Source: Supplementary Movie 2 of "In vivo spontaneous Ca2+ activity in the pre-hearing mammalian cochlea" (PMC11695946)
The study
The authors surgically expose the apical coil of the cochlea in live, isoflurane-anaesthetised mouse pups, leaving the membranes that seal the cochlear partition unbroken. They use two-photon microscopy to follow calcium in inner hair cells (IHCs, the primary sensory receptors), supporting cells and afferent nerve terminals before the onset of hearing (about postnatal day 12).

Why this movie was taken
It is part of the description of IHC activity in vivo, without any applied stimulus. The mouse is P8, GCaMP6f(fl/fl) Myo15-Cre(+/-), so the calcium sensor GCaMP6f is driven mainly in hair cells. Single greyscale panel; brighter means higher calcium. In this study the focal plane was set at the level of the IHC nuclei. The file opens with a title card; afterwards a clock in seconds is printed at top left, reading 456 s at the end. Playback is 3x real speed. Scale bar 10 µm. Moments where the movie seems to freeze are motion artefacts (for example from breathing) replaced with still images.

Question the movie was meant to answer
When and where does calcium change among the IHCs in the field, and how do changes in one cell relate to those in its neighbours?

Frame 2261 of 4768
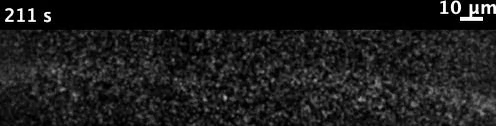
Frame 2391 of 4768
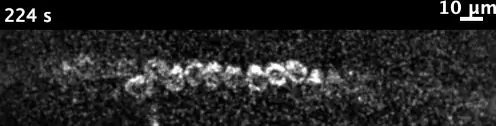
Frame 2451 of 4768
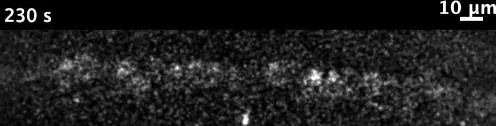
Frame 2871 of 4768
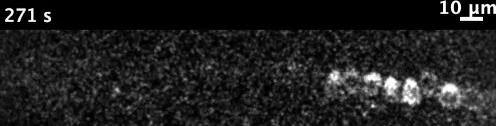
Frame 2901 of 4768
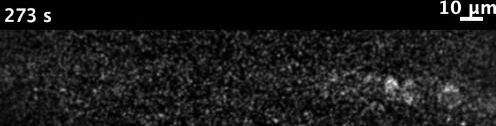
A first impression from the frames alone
Very bright compact signal outside the inner hair cell row during the fourth burst. Seen: while the longest burst is running, a compact spot as bright as the active hair cells appears at the field edge at 224 s. At 230 s a bright spot lies about 40 µm farther along. A faint standing spot seems to exist at the second place in several quiet frames (about 3, 100, 139 and 203 s), so that one may be a fixed structure that brightened. The notes do not mention either. Known: Myo15-Cre can also drive the sensor in outer hair cells, which can show their own calcium activity before hearing. Inference: this may be the tip of an outer hair cell, a leaky-expressing supporting cell or a process, recruited with the inner hair cells. It could link the two sides of the organ of Corti in one event. Two fixed sources firing in turn and one moving source are both possible. Passing autofluorescent material is the dull alternative.

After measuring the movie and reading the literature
Two off-row flashes during one hair-cell burst
During one of ten bursts of hair-cell activity in a living mouse pup, two small spots about 20 µm beside the inner hair cell row lit up about 3 seconds apart; they may be stray sensor-carrying supporting cells crossed by a calcium wave, but this was not tested.

What could not be tested comes first. No marker identifies the cells, both sources are cut by the field edge, and no comparable hair-cell movie reaches this far off the row. One event in one mouse carries the whole case.

What is seen: in 1 of 10 burst windows, two fixed sites about 20 µm off the hair-cell row lit up in turn. Site A rose at 224.2 s and faded after 226.6 s. Site B, about 41 µm along, rose at 227.4 s, saturated the display and was gone by about 231 s. B stays in place and has a permanent faint image, a thin radial streak; A has none that is clear. Static puncta neither moved by more than 0.3 px nor changed brightness, so motion and focus do not explain the flashes. Across 456 s these are the only two sizeable off-row transients. Neither site responded detectably in the other 9 burst windows, including one at 11 s over the same stretch of row.

What is inferred: the two onsets imply about 13 µm/s, slower than this row's spread (about 44 µm/s) and near the paper's 22 ± 8 µm/s for waves in the greater epithelial ridge (GER), the supporting tissue on the inner side of the row. B's duration matches ridge events in Movie 5 (about 2.9 s), and the spacing fits a ridge wave's extent. The side looks like the ridge side by the authors' convention and by weak row curvature, which is not significant at 99%. The Methods admit other sensor-positive cells. I put a ridge wave glimpsed through two stray cells at about 55%.

What counts against it: both sites lag the nearest hair cells, A by about 0.8 s and B by about 3 s. In Movie 5 the ridge leads by about half a second, and B's lag is outside the measured 10-90% range. Two points cannot establish a wave. A wave starting nearer the row could arrive late, but none is seen. A sensor-bearing nerve process, outer hair cells, or two separate supporting-cell transients remain possible. Outer hair cells are less likely: their spontaneous activity is described only in the first postnatal days, ex vivo. A single moving source is not supported, though the 0.78 s sampling does not strictly exclude it.

Fig. 3a is this burst; its crop leaves an unlabelled speck from B at 8 s, and no passage read mentions it. The mechanism is already the paper's Fig. 5. This is a real event with a probably ordinary cause. A wider field at P8 with a supporting-cell marker would settle it.

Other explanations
- Nerve fibre or other radial process with ectopic GCaMP (about 13%). For: B's baseline is a thin radial streak. Against: silent in 0 of 9 other bursts' windows (no response in any), and B lags adjacent IHCs by about 3 s.
- Outer hair cells (about 12%). For: Myo15-Cre is hair-cell driven; the side is inferred, not proven. Against: the side appears modiolar, narrow streak or flask rather than a regular row, and OHC spontaneous activity is described only in the first postnatal days ex vivo, unknown in vivo (PMC13237392); this mouse is P8.
- Two separate supporting-cell transients, no shared wave (about 10%). For: isolated supporting-cell transients are reported at P14, and two points do not make a wave. Against: the only two off-row transients in 456 s both fall inside one burst, while bursts fill about 6% of samples.
- Debris, motion or focus artefact (about 3%). Against: fixed sites, B's permanent image, drift at most 0.3 px, static puncta unchanged.
- One moving source: not supported rather than strictly excluded. B is a permanent structure that brightens in place and nothing bright is seen between the sites, but frames are 0.78 s apart and overlap in time is not shown.
- Something else: about 7%.

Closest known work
Nearest, opened: PMC11695946 (source paper), GER waves recruiting IHCs in vivo. What is left as new: only that one burst in a P8 Myo15-Cre mouse has two sparse off-row flashes, in sequence and late; the cell type is not identified.
- PMC13237392 (2026 review, passages opened): GER waves synchronise IHCs in vivo; OHC activity only early and ex vivo.
- PMC6484507 (passages opened): GER waves spread to Deiters' cells and synchronise OHCs in neonatal explants. Differs: ex vivo, early age, other side of the row.
- PMC13402436 (passages opened): fast 'Ca2+ lightning' in inner supporting cells. Differs: ultra-long and ultra-fast.
- PMC6262317 (abstract only): waves across supporting and sensory cells.
- PMC5299610 (abstract only): Gfi1-Cre recombines in non-hair cells; a different line, analogy only.

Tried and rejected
- A third faint streak at x≈70: no transient in the burst.
- Static puncta at x≈226 and 381: no burst-linked change, used as negative controls.
- Movie 1 hits near the lower edge are the lower rims of IHCs, not off-row sources.
- Opposite side of the row: only noise.
- A paper on Myo15-Cre leak into supporting cells: not found in two searches.
- Overlap of A and B in time, used in my first draft to exclude a moving source: withdrawn, B's 226.6 s value is within its baseline noise.

